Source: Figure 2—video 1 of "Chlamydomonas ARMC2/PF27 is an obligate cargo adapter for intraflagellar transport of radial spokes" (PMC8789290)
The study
The authors ask what the armadillo repeat protein ARMC2 does in building flagella of the green alga Chlamydomonas reinhardtii. They use mutants, fluorescently tagged proteins and live imaging. Intraflagellar transport (IFT) is motor-driven, two-way movement of protein carriers (trains) along flagella.

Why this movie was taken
It is part of the basic description of how single ARMC2 particles behave in living flagella. The printed label reads pf14 armc2 ARMC2-NG: a double mutant (pf14 lacks the radial spoke protein RSP3) expressing ARMC2 with a NeonGreen-containing tag (called 3xTAG in the paper). The related figure panel used the pf27 strain instead. Greyscale signal is tagged ARMC2, by TIRF microscopy. Left: the video, with flagellar tip (up) and base (down) marked. Right: the corresponding kymogram (position against time), tip also marked. Recorded at 10 fps; the clock counts seconds, 0.0 to 11.9. No scale bar. Whether the flagellum is full-length or regrowing is not stated.

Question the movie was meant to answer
Does tagged ARMC2 move within the flagellum, and if so, how and where?

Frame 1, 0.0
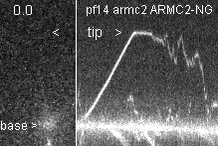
The system is a single Chlamydomonas flagellum, a microtubule axoneme wrapped in membrane. It has no ribosomes, so its proteins are made in the cell body and must enter through the base. In Chlamydomonas generally, IFT trains assemble there, kinesin-2 carries them along the doublets to the tip, and IFT dynein returns them. Some proteins ride these trains and others enter by diffusion. The experiment asks which behaviour ARMC2 shows: a train-bound protein should move at steady speed in one direction, while a free one should wander back and forth. The pf14 background lacks RSP3, a core radial spoke protein, so any ARMC2 movement seen here does not require RSP3.

At 0.0 s the flagellar shaft carries no ARMC2 particle distinguishable from noise. Tagged ARMC2 appears instead as a diffuse haze at the base, probably a pool near the basal bodies awaiting entry, although cell-body fluorescence may contribute. A small spot just below the base cannot be assigned. The kymogram already summarises the whole recording: one straight track from base to tip, a stationary period there, then a fainter, irregular path back toward the base. This predicts directed transport followed by diffusion-like movement, which the live frames should now show.

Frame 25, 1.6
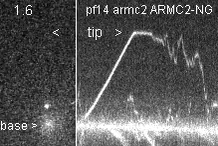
Tagged ARMC2 has entered the flagellum and is now moving toward the tip, most likely as cargo on an anterograde IFT train. A compact particle emerges from the basal haze at about 1.0 s and advances in small, same-direction steps, reaching about a fifth of the way along the shaft at 1.6 s. A freely diffusing protein would be expected to reverse over this time, so the persistence points to a motor, probably kinesin-2 pulling the train. Trains are not labelled here, so the link to IFT is inferred from the motion.

ARMC2 probably also enters without a train. A weak signal appears at about 30–40% of the shaft at 0.1 s, is stretched between roughly a quarter and 45% at 0.3–0.4 s, then lies near 18% at 0.5 s before the shaft empties. Such a fast trip out and back fits diffusion, by one smeared molecule or perhaps two. On the far side of the base another signal behaves similarly, coming from the field edge to close to the base by 0.6 s and going out again by 0.9 s, perhaps free ARMC2 in the sister flagellum. The basal haze persists throughout, consistent with a larger pool of ARMC2 there.

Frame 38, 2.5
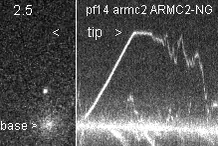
The ARMC2 particle is still being carried toward the tip, moving from about a fifth to over a third of the way along the shaft in 0.9 s without a clear pause or reversal. This near-constant pace strengthens the case for a motor. At roughly 17–18% of the flagellum per second, a 10–12 µm flagellum would give about 2 µm/s, typical of kinesin-2-driven anterograde IFT in Chlamydomonas. The true length is not given, so that match is conditional.

The particle stays compact and about equally bright, so ARMC2 has probably remained attached to its carrier with no visible unloading in the proximal shaft. It may be one molecule or a few, and brightness alone cannot say which. No second ARMC2 particle follows it, although the basal haze persists. Because many trains normally enter a flagellum every few seconds, most probably carry no detectable ARMC2, but the trains themselves are unlabelled here.

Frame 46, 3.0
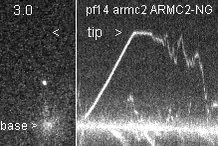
The same carrier is still pulling ARMC2 toward the tip, now nearly halfway along the shaft. The particle covers about 9% of the flagellum in 0.5 s, close to 18% per second, so its speed has not changed since the proximal shaft. Diffusion would scatter these steps in both directions, whereas a motor walking along a doublet microtubule keeps them one-way. At this pace ARMC2 should reach the tip at about 6 s. The particle also stays compact and similarly bright, giving no sign that ARMC2 is being released or exchanged along the way.

Behind it, a faint elongated signal extends from the basal haze into roughly the lowest quarter of the shaft at 3.0 s. This may be unbound ARMC2 making a brief diffusive entry, as suspected at 0.3 s, but it is barely above the haze's own flicker and forms no compact particle. Only continued movement up the shaft would show that another ARMC2 had entered.

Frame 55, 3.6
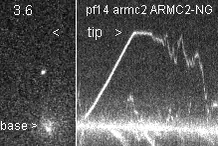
The motor is still carrying ARMC2 toward the tip, now past the middle of the shaft. The particle advances from just under half to nearly three-fifths of the flagellum in 0.6 s, at 19–20% per second. That is close to its earlier pace, again with no reversal. More than half the journey on one carrier suggests that ARMC2 is stably attached rather than repeatedly letting go and rebinding, since release should produce pauses or diffusive jumps. Arrival near 6 s still looks likely.

The faint proximal signal at 3.0 s is gone by 3.1 s, and no particle continues up the shaft. If it was unbound ARMC2, its visit was brief; flicker of the basal haze explains it equally well.

At 3.6 s a brighter, more compact signal lies at the lower side of the haze. The kymogram contains tracks leaving the base in the opposite direction, so this could be another ARMC2 departing, perhaps into the sister flagellum, but one frame cannot show movement.

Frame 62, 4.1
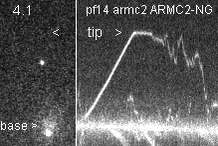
A motor still carries ARMC2 toward the tip, and a second ARMC2 particle is now probably leaving the base in the opposite direction. The first particle goes from just under three-fifths to about two-thirds of the shaft in 0.5 s, roughly 20% per second, with no pause or reversal. It stays compact, so ARMC2 shows no sign of detaching; at this pace it should reach the tip slightly before 6 s.

The signal noted at the lower side of the basal haze at 3.6 s persists, shifts steadily away from this flagellum and separates as a compact spot by 4.1 s. That makes a real particle more likely than flicker, and fits a kymogram track leaving the base in that direction. An IFT train entering the sister flagellum would explain it, though movement in the cell body remains possible. It has covered only about 4% of the flagellum's length, slower than the first particle, perhaps because it is still entering or its path is tilted.

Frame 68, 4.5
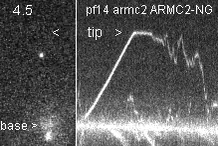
The motor keeps ARMC2 moving toward the tip, and the second ARMC2 particle continues away on the other side of the base. The first particle goes from about two-thirds to three-quarters of the shaft in 0.4 s, still close to 20% per second, with no reversal. Its signal is now about a fifth lower than in the lower half of the shaft. The fall is gradual, so weaker illumination or some bleaching toward the distal flagellum is likelier than ARMC2 leaving the train. ARMC2 therefore seems to remain bound, and any wholesale release must come later. At this pace the tip is a little over a second away, near 5.7 s.

The second particle has moved only another 3–4% of the flagellum's length, mostly in the last 0.2 s. Its continued outward movement favours a real departure over flicker in the basal pool. The uneven pace fits a carrier leaving the base region and getting under way, probably in the sister flagellum, but shifts this small cannot separate true acceleration from position error. The main shaft contains no other distinct ARMC2 particle.

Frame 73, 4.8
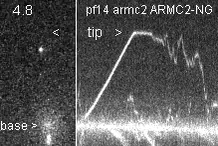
The motor has now carried ARMC2 into the last fifth of the flagellum, and the second ARMC2 particle is moving away from the base more convincingly. The first particle goes from about 75% to 81% of the shaft in 0.3 s, still close to 20% per second. It stays compact and bright, so neither its carrier nor its attachment shows any sign of change as the tip approaches. Arrival near 5.7 s still fits.

The second particle covers another 3–4% of the flagellum's length in 0.3 s, after needing 0.4 s for a similar distance, and always in the same outward direction. This continued one-way movement favours motor transport, probably into the sister flagellum. It remains slower than the first, matching its shallower kymogram track; a tilted path could explain that without a slower motor. Its signal is elongated at 4.8 s, perhaps through movement during the exposure, although two closely spaced ARMC2 molecules are also possible.

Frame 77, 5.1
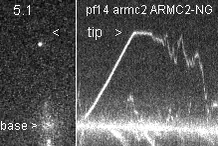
The motor has brought ARMC2 close to the tip, while another ARMC2 may be entering the proximal shaft without a train. The first particle moves from about 81% to 87% of the flagellum in 0.3 s, still near 19% per second. It stays compact and bright, so neither slowing nor unloading is visible this close to the end. Arrival near 5.7 s remains likely.

At 5.1 s a faint, elongated signal extends above the basal haze into about the lowest quarter of the shaft. It is better supported than the earlier flickers because the kymogram shows a weak excursion to roughly 30% of the shaft, followed by a return, beginning when the main track reaches this height. That would fit an unbound molecule diffusing in and out, though one live frame shows neither direction.

The second ARMC2 particle now lies at the edge of the recorded field on the far side of the base, so its further transport, probably in the sister flagellum, can hardly be followed.

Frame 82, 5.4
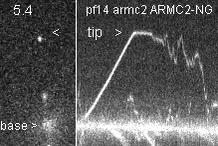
Two ARMC2 molecules or small groups now show contrasting behaviour in the same flagellum: one is still pulled by a motor, while the other has probably entered without a train. The motor-carried particle goes from about 87% to 93% of the shaft in 0.3 s, still near 20% per second and compact, so ARMC2 has not visibly slowed or detached just short of the tip.

The faint proximal smear at 5.1 s was a real ARMC2 entry: by 5.2 s it has become a distinct spot about 30% of the way up. It then hovers there, shifting by only 1–2% first toward the base and then toward the tip, whereas the motor-driven particle moves steadily forward. A fast entry followed by small reversals fits diffusion, perhaps with brief binding to the axoneme or membrane. Its blurred, elongated shape at 5.4 s suggests renewed mobility, but the return shown in the kymogram has not yet occurred.

The oppositely directed ARMC2 particle is leaving the recorded field.

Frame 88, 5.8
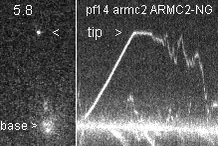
The motor has delivered ARMC2 to the flagellar tip, while the second ARMC2 near the base has started to drop back. The carried particle rises from about 93% to 97% by 5.6 s at its usual pace, then reaches the tip by 5.8 s, matching the arrival predicted from its earlier speed. It is still compact and bright, so arrival has not yet caused visible release. In Chlamydomonas generally, anterograde trains disassemble and reorganise at the tip, where much of their cargo is let go.

The proximal ARMC2 holds at 30–32% of the shaft and is sharp at 5.5–5.6 s, as if briefly bound. It blurs at 5.7 s, then appears as a faint streak near 22% at 5.8 s. That shift, about four times the carried particle's usual step in 0.1 s, is probably too fast for retrograde IFT, so release followed by diffusion is likelier.

The oppositely directed particle is no longer visible.

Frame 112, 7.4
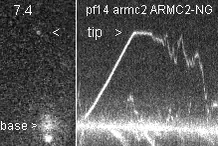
ARMC2 now stays at the flagellar tip, while the molecule that entered near the base goes back. For 1.6 s the tip particle moves by no more than about 1% of the shaft, unlike its steady approach. It is probably held on a remodelling IFT train or on a tip structure, since free ARMC2 should wander away. Its total signal settles about a third below its level just before arrival and does not recover, apart from frame-to-frame flicker. Partial release, bleaching of some tags or the tip lying higher in the TIRF field could explain this, so dimming alone does not show unloading. The plateau in the kymogram is about to end.

The proximal ARMC2 is briefly compact at about 16% of the shaft at 5.9–6.1 s and has merged with the basal haze by 6.3 s. This stop-and-go return supports diffusion with short binding.

On the far side of the base, an ARMC2 signal moves out to about 13% of a flagellum's length by 6.3 s and comes back by 6.9 s, as a diffusive visit would. From 7.0 to 7.4 s an ARMC2 particle moves steadily outward, probably on a train into the sister flagellum.

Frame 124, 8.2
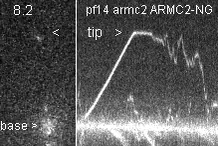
ARMC2 has left the tip and is drifting back into the distal flagellum, probably because its carrier or tip attachment has released it. It becomes faint and blurred as it leaves, lying about 4% of the shaft below the tip at 7.7 s and 6% at 7.8 s, but still only 6% at 8.2 s. This uneven movement averages under 10% per second, slower than the inbound run and well below retrograde IFT, which in Chlamydomonas runs at about 3 µm/s against 2 µm/s for anterograde trains (PMC5662288). It favours hindered diffusion or short rebinding, although a reversal, the clearest sign of diffusion, has not yet been seen live. Just below the tip ARMC2 gives only about 60% of the signal it gave when passing there inbound, so the dimming at the tip was lasting: part of the particle was shed, or some of its tags bleached.

On the far side of the base, the other ARMC2 particle continues outward and reaches the field edge at about 7.9 s, consistent with motor transport into the sister flagellum. At 8.2 s a faint proximal spot appears at about 19% of the shaft, perhaps another brief diffusive entry, but one frame cannot establish it.

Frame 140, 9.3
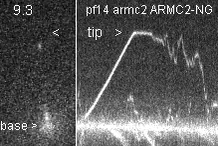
Free ARMC2 is now wandering back and forth in the distal flagellum, providing the live reversal that was missing at 8.2 s. It drifts from about 6% to 9% of the shaft below the tip by 8.7 s and 12% at 8.8 s, jumps back to roughly 5% at 8.9 s and 2% at 9.1 s, then lies about 14% below it at 9.3 s. The upward jump and the last shift both correspond to at least 60% of the shaft per second, three times the inbound pace and probably too fast for retrograde IFT. It is sharp during the slow drift but faint and smeared as it returns to the tip, consistent with hindered or briefly bound periods between freer diffusion. The train has therefore probably let go of ARMC2, although the train itself is unlabelled.

Near the base, the spot seen at 8.2 s falls to about 15% by 8.4 s and disappears into the haze, supporting a brief diffusive entry. Another faint spot near 21% at 9.1 s is followed by a brighter one near 11% at 9.3 s, possibly a second short visit.

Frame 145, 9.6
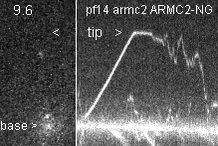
Free ARMC2 keeps moving down the distal flagellum by fits and starts, as expected for diffusion with brief binding. From 14% of the shaft below the tip at 9.3 s, it drops to about 19% at 9.4 s and 23% at 9.5 s, then barely moves by 9.6 s. The average, about 30% per second, is 1.5 times the inbound pace and could match retrograde IFT over so short a time. The halt, after the reversal already seen, makes a dynein-driven train less likely. The particle blurs while moving and is more compact, though faint, once it stops. The kymogram shows it later returning nearly to the tip.

The second basal visit suspected at 9.3 s now looks real: ARMC2 moves from about 11% of the shaft above the base to 17–18% by 9.5 s, then falls back to about 9% at 9.6 s. This quick reversal fits diffusive entry without a train, though one molecule replacing another in the haze cannot be excluded.

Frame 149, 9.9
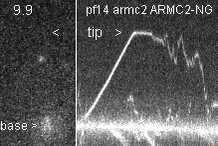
Free ARMC2 reverses again in the distal flagellum, which further supports diffusion over a dynein-driven ride home. From its brief halt about 24% of the shaft below the tip, it jumps back to about 17% by 9.7 s, slips to about 19% at 9.8 s and reaches 28–29% at 9.9 s. The upward jump corresponds to about 60% of the flagellum per second and the last drop to about 90%. Both are several times the inbound train's pace, so neither a kinesin-2 nor a retrograde train is a likely explanation. ARMC2 is blurred at 9.7–9.8 s but compact again at 9.9 s, fitting fast free movement and perhaps another short bound period. The kymogram predicts its next large swing will be toward the tip.

The second basal visit ends: that ARMC2 stays compact about 9% above the base at 9.7 s, then merges with the haze by 9.8 s. It probably rejoined the basal pool, though bleaching would look similar.

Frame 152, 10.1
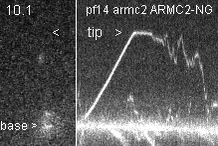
Free ARMC2 has paused in the distal flagellum, probably through another brief binding to the axoneme or membrane. After its fast drop at 9.9 s it stays about 28–29% of the shaft below the tip through 10.1 s, shifting by no more than about 1%, which is within position error. A retrograde train at the inbound pace would have moved ARMC2 some 4% toward the base in this time, so the halt fits diffusion with short stops. ARMC2 is compact at 9.9–10.0 s but fainter and stretched along the shaft at 10.1 s, perhaps because it is coming loose, although noise could do the same. The upward swing predicted by the kymogram has not yet begun.

Near the base, a new spot separates from the haze by 10.1 s, about 13% up the shaft. It is probably a third brief diffusive entry from the basal pool. A small excursion in the kymogram at about this height supports that, but one live frame shows no direction.

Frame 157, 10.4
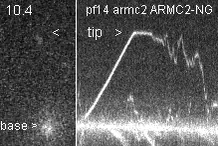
Free ARMC2 has come off its brief stop and swung back toward the tip, the upward move the kymogram predicted. Between 10.1 and 10.2 s it jumps from about 28% to roughly 13% of the shaft below the tip. It then slows, lying near 11% at 10.3 s and 8% at 10.4 s. The jump corresponds to about 150% of the flagellum per second, at least seven times the inbound train's pace, so kinesin-2 is an unlikely driver. ARMC2 is faint and stretched along the shaft after the jump and compact again at 10.3 s, fitting fast diffusion followed by hindered movement or rebinding. The slower last steps alone would resemble an anterograde train.

The third basal visit is probably a real diffusive entry: that ARMC2 stays near 12–13% of the shaft, is at about 16% at 10.3 s, and is no longer distinguishable at 10.4 s. A quick return to the basal pool is likely, though bleaching or excessive blur would look the same.

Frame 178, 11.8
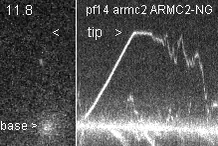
Free ARMC2 has completed its swing to just short of the tip, moved away again and then hovered, as diffusion interrupted by brief binding would predict. From about 8% of the shaft below the tip it rises to 3% by 10.6 s, then falls to 10% at 10.7 s, 21% at 10.9 s and 29% at 11.1 s. This fall averages about 50% of the flagellum per second, well over twice the inbound pace, whereas retrograde IFT in Chlamydomonas is only about 1.4 times faster than anterograde (PMC5662288). ARMC2 then hovers at about 28–33% from 11.2 to 11.8 s, shifting back and forth by 3–5%. It is mostly compact and brighter here, probably held for moments on the axoneme or membrane, and stretched along the shaft at 11.8 s, perhaps as it loosens. The kymogram shows one more swing toward the tip before a steep drop toward the base, neither yet seen live.

Near the base, a faint spot at about 19% of the shaft at 11.3 s rises to about 25% at 11.5 s, where it is compact, and is gone by 11.6 s, probably another brief diffusive entry. On the far side of the base an ARMC2 signal also extends outward at 10.6–10.8 s and is no longer distinct by 11.0 s, perhaps a similar visit into the sister flagellum.

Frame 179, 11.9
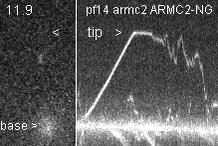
Free ARMC2 is still near its last stopping place and may be starting the final upward swing shown in the kymogram. It shifts from about 32% to 28% of the shaft below the tip in 0.1 s and remains faint and stretched along the shaft. The step is no larger than the back-and-forth shifts since 11.3 s, so alone it is not evidence of release. The earlier large reversals make the case for diffusion.

The live clock ends here with ARMC2 still in the distal third. The kymogram runs about two seconds longer: ARMC2 rises only slightly, to about 25% below the tip, then falls through the lower shaft at about 50% per second, nearly three times the inbound pace and probably too fast for a typical retrograde train. Its trace breaks up near the basal haze, where a bright stationary signal later appears at about a fifth of the shaft, either this ARMC2 or a new entry. Overall, ARMC2 seems to ride in on a train, unload at the tip and return mainly by diffusion. Trains are unlabelled, so the IFT link rests on motion.

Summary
A flagellum makes no proteins, so ARMC2 must enter from the cell body. Tagged ARMC2 forms a pool at the base throughout the movie. One ARMC2 particle leaves this pool at about 1.0 s and moves toward the tip at 18% of the shaft per second in the lower half and 20% in the upper half, without visible pauses or reversals, as expected for cargo on a kinesin-2-driven IFT train. It reaches the tip by 5.8 s and stays until about 7.6 s, losing about a third of its signal for good. ARMC2 then drifts off the tip and wanders through the distal third until 11.9 s, mixing fast jumps in both directions with short halts. This indicates release, then diffusion with probable brief binding. The kymogram, which runs about two seconds longer, shows its fall toward the base. Other ARMC2 makes short, probably train-free visits to the lower shaft, most clearly at 0.1–0.5 and 5.1–6.3 s. Two particles move away on the far side of the base (3.6–5.4 and 7.0–8.2 s), probably into the sister flagellum, which also seems to receive brief out-and-back visits.

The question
The movie clearly answers that tagged ARMC2 moves within the flagellum: one particle travels to the tip in a steady, one-way run (1.0–5.8 s), dwells there (5.8–7.6 s), then moves irregularly (7.7–11.9 s). Reversals at 8.8–9.1, 9.6–9.7 and 10.1–10.6 s favour diffusion over a dynein-driven return. Mean squared displacement after release also grows in proportion to time. For a 10–12 µm flagellum it gives a diffusion constant of roughly 1.3–1.9 µm²/s, like kinesin-2 after it leaves trains at the tip (1.7 µm²/s, PMC5662288). It answers how only partly. Trains are unlabelled and there is no scale bar, so IFT is inferred from steady motion and unloading from the change in behaviour. The final return appears only in the kymogram. This is essentially one full journey, in cells lacking RSP3, so RSP3 is not required for it.

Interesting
1. ARMC2 enters the lower shaft apparently without trains, reaching 30–45% and returning (0.1–0.5 and 5.1–6.3 s; weaker visits at 8.2–11.5 s). The base may admit free ARMC2, with IFT needed for efficient delivery to the tip. Moderately sure. Test: two-colour imaging with an IFT protein, and tracking after IFT is switched off in *fla10* temperature-sensitive mutants.

2. ARMC2 stays about 1.8 s at the tip, then pauses repeatedly in the distal shaft. Release may be a slow step; another flagellar cargo adapter, ODA16, is freed from IFT by ARL3 in trypanosomes (PMC11373600), and ARMC2 might need a similar switch. The dimming at the tip could be part of the particle leaving, or bleaching. The dwell is clear; its cause is a guess. Test: compare dwell, pause times and brightness steps with and without RSP3, with labelled trains, and after ARL3 loss.

3. Only one clear train-like entry occurs in this flagellum in 12 s despite a persistent basal pool, so loading, rather than supply, may be limiting. Low confidence: haze may include cell-body fluorescence, and entry varies widely. In the study's other movies, around ten straight ARMC2 tracks cross one RSP3-expressing flagellum in 22 s, but only one crosses the long flagellum of a regenerating cell in 21 s. Test: count ARMC2 per labelled train in regrowing and full-length flagella.

